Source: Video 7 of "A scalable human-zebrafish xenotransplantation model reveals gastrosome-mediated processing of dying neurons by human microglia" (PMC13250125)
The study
The authors inject human iPSC-derived microglia-like cells into the optic tectum of 2-day-old zebrafish embryos, a brain region with much natural neuronal death, and image live how these cells behave and handle dying neurons.

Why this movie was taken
It is part of the live imaging of transplanted human cells near apoptotic neurons. The host is an irf8 st95 mutant embryo, which lacks its own microglia and macrophages. Green: a wild-type human microglia-like cell with cytoplasmic GFP. Yellow-orange (false colour): the secA5-BFP reporter, driven by the neuronal nbt promoter, marking apoptotic neurons. Single panel. The printed clock runs from 0 to 165 min, with 5 min between frames. The matching figure panel was taken on a light-sheet microscope and has a 5 µm scale bar; the bar in the movie carries no number. A red dot seen in the last frame is an added mark; the movie's description does not explain it. The embryo's age is not stated for this movie.

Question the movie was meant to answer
How does a transplanted human microglia-like cell interact with a nearby apoptotic neuron over time?

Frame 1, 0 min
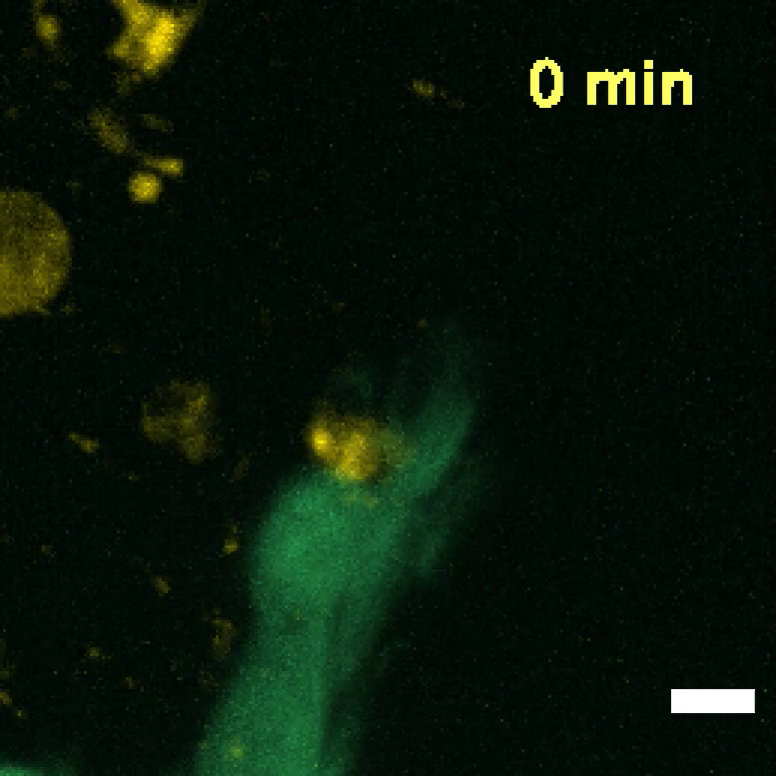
A human microglia-like cell, filled with cytoplasmic GFP, is already in close contact with a dying zebrafish neuron at the first time point. In the developing tectum many neurons die by apoptosis and expose phosphatidylserine on their outer membrane. Neurons secrete the annexin V-based reporter secA5-BFP, which binds this lipid and so marks corpses and their fragments. Microglia normally sense nucleotides released by dying cells, recognise phosphatidylserine through receptors and bridging molecules, wrap the corpse in an actin-driven cup, seal it into a phagosome and digest it in lysosomes. The irf8 mutant host has no microglia or macrophages of its own, so the movie tests whether the human cell can carry out these steps on fish neurons.

The cell is polarised toward a lumpy, secA5-positive corpse, probably already fragmenting. Its broad front abuts the corpse and a thick arm extends along one flank, with fainter GFP beyond, leaving the corpse in a pocket open on the opposite side. This resembles an early phagocytic cup, though contact without engulfment is also possible. Small secA5 specks overlap the cell, but one view cannot show whether they are internalised. Other secA5-positive bodies lie nearby without GFP contact, consistent with poor clearance in this host.

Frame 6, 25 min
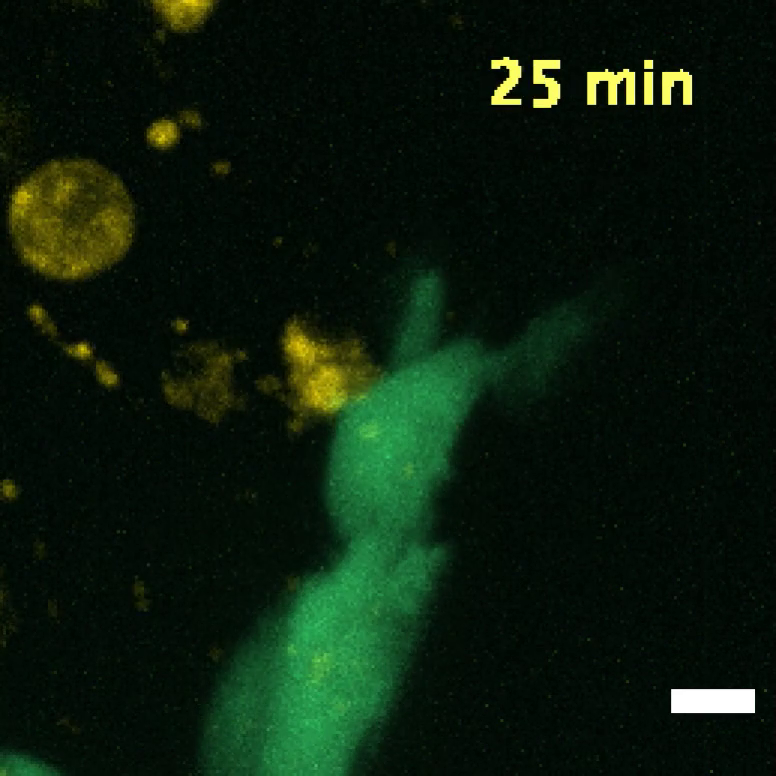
The human microglia-like cell keeps probing the corpse but does not enclose it, so the possible cup of the first note has not become a phagosome. Around 10 to 15 min, thin GFP-filled processes reach over the corpse's far side and briefly form a faint cap. By 20 min the cap has faded, and at 25 min the secA5-positive corpse lies mostly exposed against the cell's flank, looser and more irregular. The arms probably withdrew before sealing; in microglia, cup closure needs sustained receptor engagement and actin assembly.

Meanwhile the cell's front advances past the corpse, extending and retracting other arms within 5 to 10 min, as a motile, surveying cell would. A narrow neck develops behind the front lobe, perhaps through contraction or squeezing between tissue elements. Small secA5 specks overlapping the cell may be nibbled fragments, though they could lie above or below it. Nearby corpses remain uncontacted.

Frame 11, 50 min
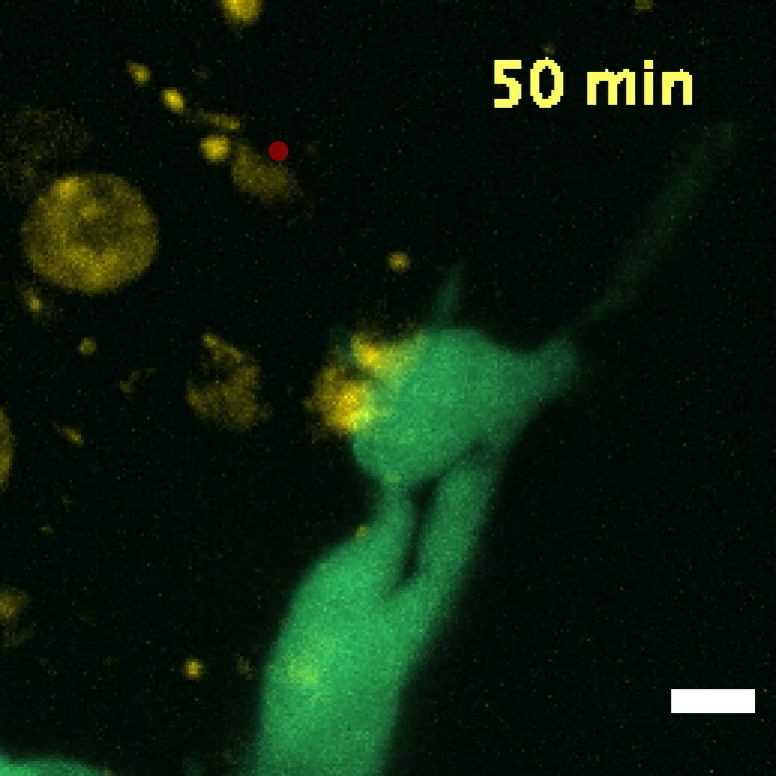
The human microglia-like cell renews its grip on the flank corpse without visibly engulfing it, while a second neuron begins to show as dying further off. From 30 min the secA5-positive flank corpse resolves into two lobes pressed into the cell. The lower one overlaps the GFP most strongly around 35 to 45 min, with a paler rounded secA5 area further into the cell. This could be a fragment entering a cup, but a sealed phagosome should exclude cytoplasmic GFP and no clear void appears, so corpse and cell may simply overlap in depth. By 50 min both lobes still protrude.

At 45 min a dim secA5 patch appears beside a small bright secA5 bead, where none was visible at 40 min, and by 50 min it is about twice as strong while the large neighbouring corpse stays constant. This neuron has probably started exposing phosphatidylserine, although movement into focus is possible. No GFP process reaches it.

The cell stays motile while holding on. Its neck thins, a second arm appears to reach the front lobe by 50 min, and from 45 min the leading process lengthens away from the corpse. Other corpses stay untouched.

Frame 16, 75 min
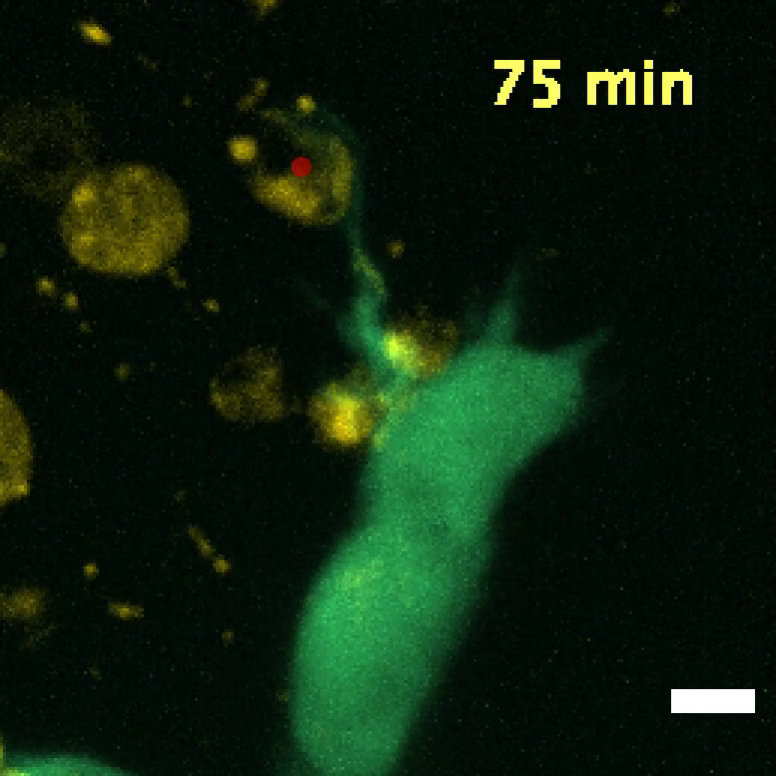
The human microglia-like cell takes on a second target, sending a long branch to the distant dying neuron while it still touches the corpse at its flank. The leading process that pointed away peaks around 55 min and withdraws by 70 min, while a thin loop near the flank corpse comes and goes. No branch toward the neuron is visible at 65 min; by 70 min a forked one emerges between the two flank lobes, one tip near the neuron. By 75 min that branch arches along and over the neuron, and the other has largely gone. Contact with exposed phosphatidylserine probably stabilises the successful branch; nucleotide guidance or chance probing could have brought it there.

The neuron's secA5 signal roughly doubles from 50 to 75 min and changes from a dim patch to a hollow cup, while the large neighbouring corpse stays constant. Binding sites are therefore probably spreading over the neuron as the branch arrives, though movement into focus could contribute. The GFP leaves one side open, so this is early wrapping at most. The cell's second arm withdraws and the neck broadens by 75 min, perhaps as cytoplasm moves forward. SecA5 signal along the branch may be fragments or overlap.

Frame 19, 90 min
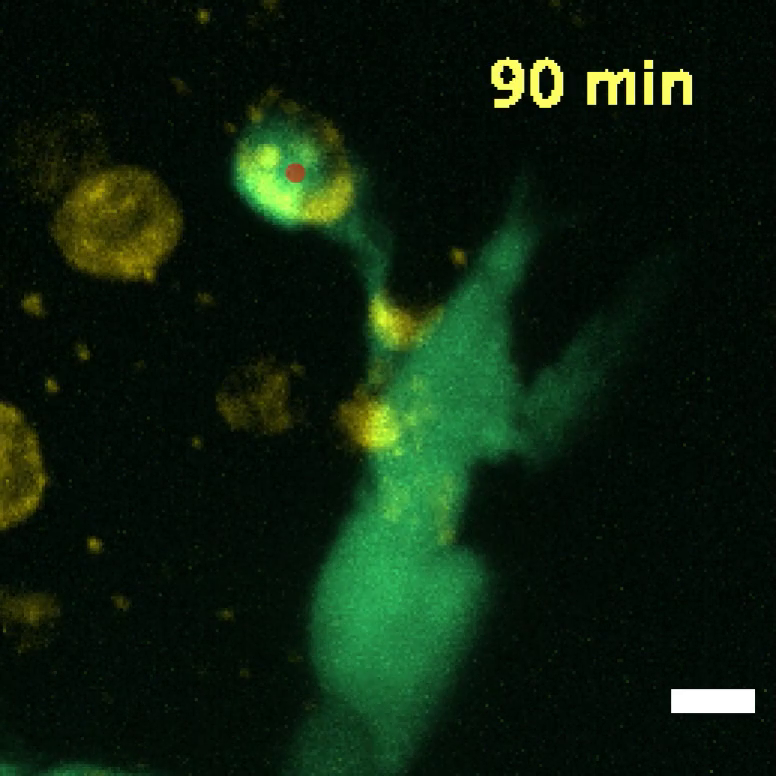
The human microglia-like cell builds a phagocytic cup at the tip of its long branch, well away from its main body. The first wrap fails: by 80 min the branch has withdrawn to the neuron's near edge. It then thickens and by 85 min spreads GFP-filled cytoplasm over one side and across the neuron's face. By 90 min strong GFP borders about nine-tenths of the secA5-positive outline, brightest on one side, and the stalk has narrowed again. Cytoplasm has probably flowed to the tip, where actin assembly and phosphatidylserine engagement would drive the cup. The GFP is as strong over the neuron's face as at its edge, with no clear dark void, so a broad sheet lies over or under the corpse; this does not show a sealed phagosome. Some secA5 signal also lies outside the strong GFP along one edge.

Nearer the body, the flank corpse's upper lobe shrinks to a crescent between branch and body, and its lower lobe overlaps the cell more. SecA5 patches accumulate over the neck, perhaps ingested fragments moving inward, though overlap in depth remains possible. Two other processes lengthen away from the targets, so the cell keeps exploring while it wraps.

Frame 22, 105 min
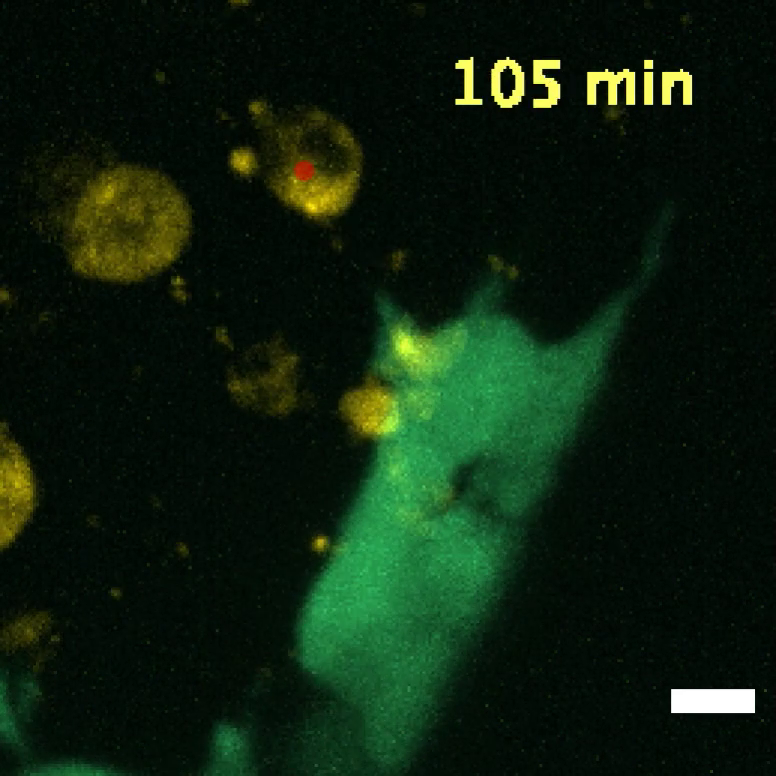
The human microglia-like cell lets go of the distant neuron, so the cup at its branch tip ends as a failed engulfment. At 95 min the cup is already opening: GFP is thick along the near edge and one flank and forms a fainter sheet over the face, but thins on the far side. By 100 min the cup is gone and the thick branch ends bluntly at the near edge, and by 105 min only a short spike remains at the body. The secA5-positive neuron stays in place, hollow and uncovered, and the round fragment beside it, which the cup had covered, is still there. Host zebrafish microglia also abandon about 40% of their cups (PMC9674339), so aborting is not peculiar to the human cell. Loss of actin support or receptor engagement before sealing could explain the retreat; nibbling of small pieces remains possible.

The branch's cytoplasm probably returns to the body, which broadens as a side process merges along the former neck, leaving a dark gap. A brief arm reaches a dim neighbouring corpse at 100 min and also withdraws. The flank corpse's upper lobe now overlaps the cell more, perhaps entering it, while the lower lobe still protrudes.

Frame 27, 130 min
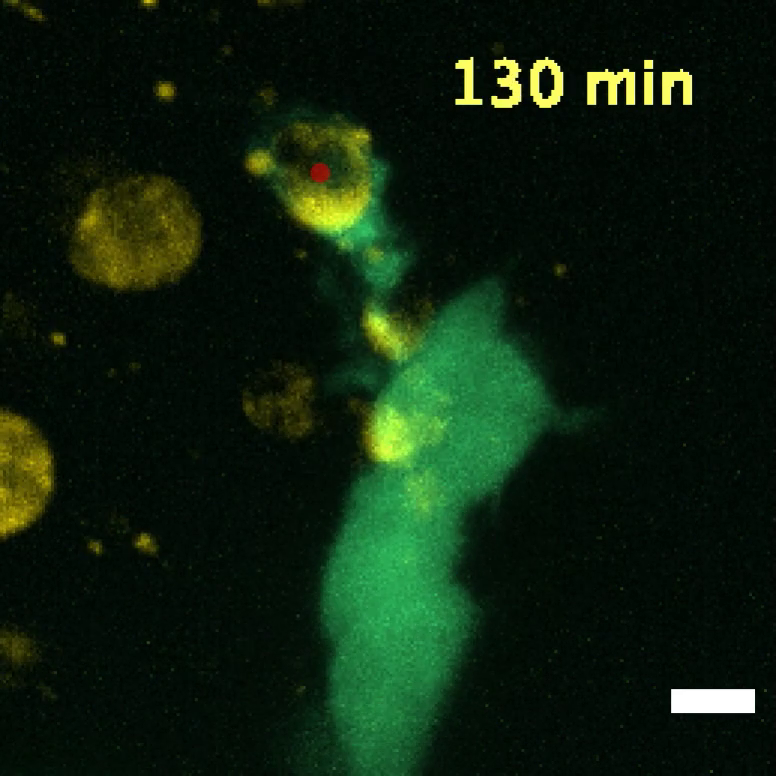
The human microglia-like cell returns to the distant neuron it had released, so that retreat was not a lasting rejection. No branch reaches the neuron at 110 min. By 115 min a forked branch arches along one side, and by 120 min it has fallen back to a thin contact at the near edge. GFP-filled cytoplasm then spreads along that edge at 125 min and lines both flanks by 130 min, about two-thirds of the outline, with only a faint rim across the far side. Persistent phosphatidylserine probably keeps the neuron attractive, and each new cup probably needs fresh actin assembly, although no marker here reports actin. The secA5 ring stays in place and closure is unproven.

At the flank, the corpse's upper lobe stands clear of the body at 130 min, near the branch base, so it has probably not been taken in. The lower lobe now overlaps the cell strongly, which fits uptake or overlap in depth, but GFP inside its outline is nearly as strong as around it, so no phagosome void is visible. A broad protrusion appears at 125 min and shortens within 5 min, so probing continues.

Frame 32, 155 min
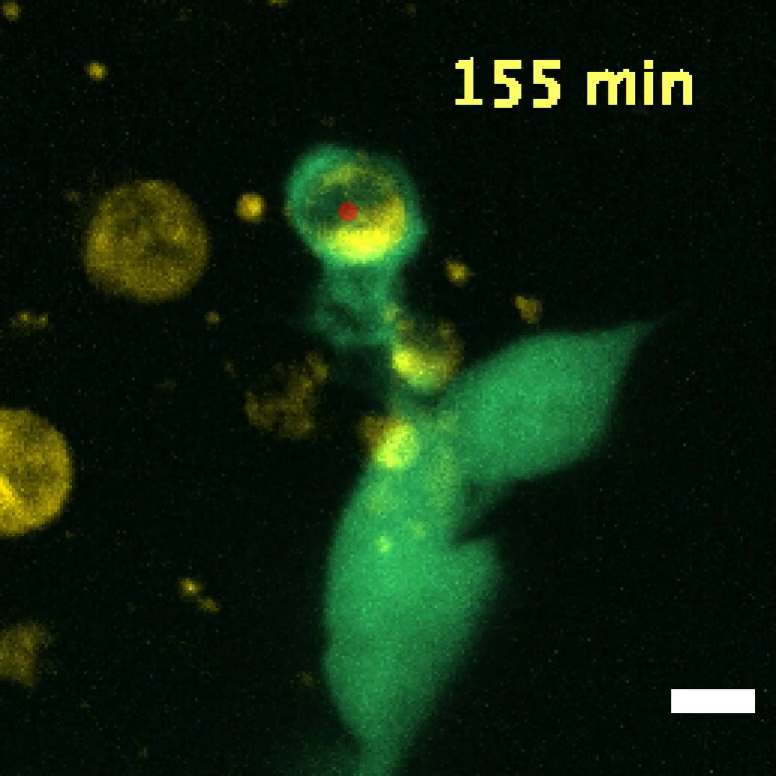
The human microglia-like cell makes its most complete cup so far around the distant neuron, after letting go of it again. By 135 min the branch has fallen back to the flank corpse's upper lobe, and the secA5-positive neuron stays uncovered through 145 min. By 150 min GFP caps the neuron's far side, linked to the body only by a faint looped stalk. By 155 min a continuous GFP rim surrounds the hollow secA5 signal and the stalk has thickened, probably as cytoplasm flows to the tip. The neuron also shifts slightly toward the body, perhaps pulled by the branch. This fits a closed or nearly closed phagosome, though one view cannot prove sealing, and a round fragment remains outside.

Meanwhile a process on the opposite side swells into a broad lobe as the neck narrows, so engulfment does not stop exploration. Both flank lobes persist; small secA5 spots over the rear body may be ingested fragments.

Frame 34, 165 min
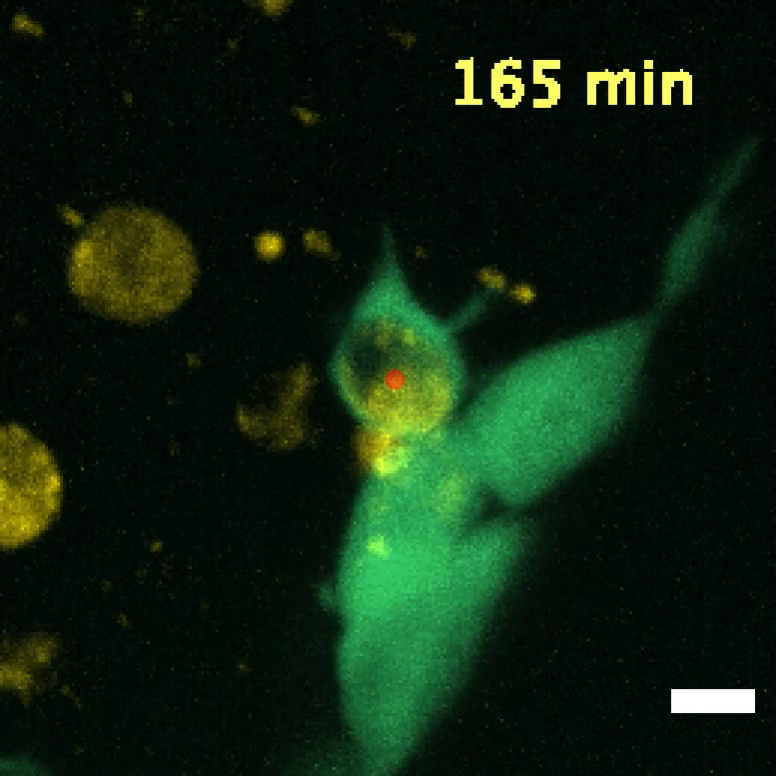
The human microglia-like cell completes the capture it had failed at several times: it pulls the wrapped neuron out of the tissue and back to its own body. By 160 min the stalk has shortened and the GFP rim, stretched into an oval, moves with the secA5-positive neuron. By 165 min the neuron has travelled more than its own diameter and lies rounded against the body. Moving together inside a continuous GFP rim strongly supports engulfment in a phagosome, more than rim shape alone. Branch contraction or microtubule motors probably provide the pull; in zebrafish microglia, phagosomes are likewise carried from branches to the soma.

The upper flank lobe is no longer separate from 160 min, so it was perhaps swept into the same compartment or hidden by overlap. SecA5 signal inside becomes weaker and more diffuse, which could mean early degradation, dilution or a focus change. The lower lobe remains.

By 165 min a spike and a thin process extend beyond the cargo, the latter reaching two small secA5 fragments, while the opposite process lengthens, so searching continues.

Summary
Dying neurons expose phosphatidylserine, which secA5-BFP marks. The human microglia-like cell finds such neurons with motile processes, wraps them in cups probably driven by actin, and can carry a wrapped neuron to its body. From 0 to 50 min it presses against a fragmenting corpse at its flank, but thin arms reach around and withdraw without clear closure. A distant neuron becomes secA5-positive from 45 min, and at 70–75 min the cell sends it a branch. The branch retreats by 80 min, spreads a cup over the neuron by 90 min, and is gone by 105 min. It returns at 115–130 min and falls back by 135 min. A new cup forms at 150 min, and a continuous GFP rim surrounds the neuron by 155 min. The cell then draws its cargo in, and by 165 min the neuron lies against the body inside that rim. Other processes keep extending throughout, while several neighbouring corpses remain, as expected in a host without its own phagocytes.

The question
The human microglia-like cell interacts with the apoptotic neuron by repeated contact, partial wrapping and release, followed by apparent engulfment at a branch tip and retrieval. The movie answers the question clearly for this sequence: contact at 75 min, cup at 90 min, release by 105 min, renewed cup at 130 min, full rim at 155 min, and joint movement to the body at 160–165 min. The early and late cups differ: at 90 min GFP covers the neuron's face without a void, whereas from 155 min a bright rim surrounds a GFP-poor centre, as expected of a phagosome. The added dot stays on or beside this neuron in every frame from 50 min, and in the study's engulfment movie (Video 6) a similar dot with a drawn path follows the engulfed neuron, so it is probably a tracking mark. The sequence resembles host zebrafish microglia, which engulf mostly at branch tips, carry the phagosome to the body and abort about 40% of cups (PMC9674339). The answer is only partial for sealing and digestion, because one view lacks depth and no lysosomal marker is present. It is also one cell.

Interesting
1. The cell repeatedly releases and recaptures the same neuron. The neuron's secA5 signal rises nearly fourfold from 50 to 145 min while a large neighbouring corpse stays nearly constant, so cup closure may need a threshold of phosphatidylserine, if focus does not explain the rise. Against this, aborted cups in zebrafish microglia do not correlate with apoptotic progression or distance (PMC9674339), which favours a limit within the phagocyte, such as unstable actin or where its centrosome lies. I am confident of the repeats, not of the cause. Actin, centrosome and PI(3,4,5)P3 reporters, with receptor blockade, could test it.

2. The cell engulfs a distant neuron while a dim corpse nearer its body and large secA5-positive bodies persist. Zebrafish microglia engulf one neuron at a time, through the branch the centrosome enters (PMC9674339), so serial uptake would leave other corpses waiting. Nucleotides, corpse age, tissue barriers, depth or chance could decide which is taken first. My confidence is low. Three-dimensional tracking of many cells, with a centrosome marker and P2RY12 blockade, would help.

3. SecA5 signal falls by about a quarter from 155 to 165 min as the neuron reaches the body, while the large neighbouring corpse stays constant, so bleaching is unlikely. In Video 6 the tracked neuron's signal also fades almost completely, more than nearby bodies that dim too. Early digestion could cause this, as could falling phagosomal calcium, since annexin V binding needs calcium. Focus change remains plausible, so confidence is low to moderate. Longer volumetric imaging with pH and lysosome reporters, with and without bafilomycin, would separate these.

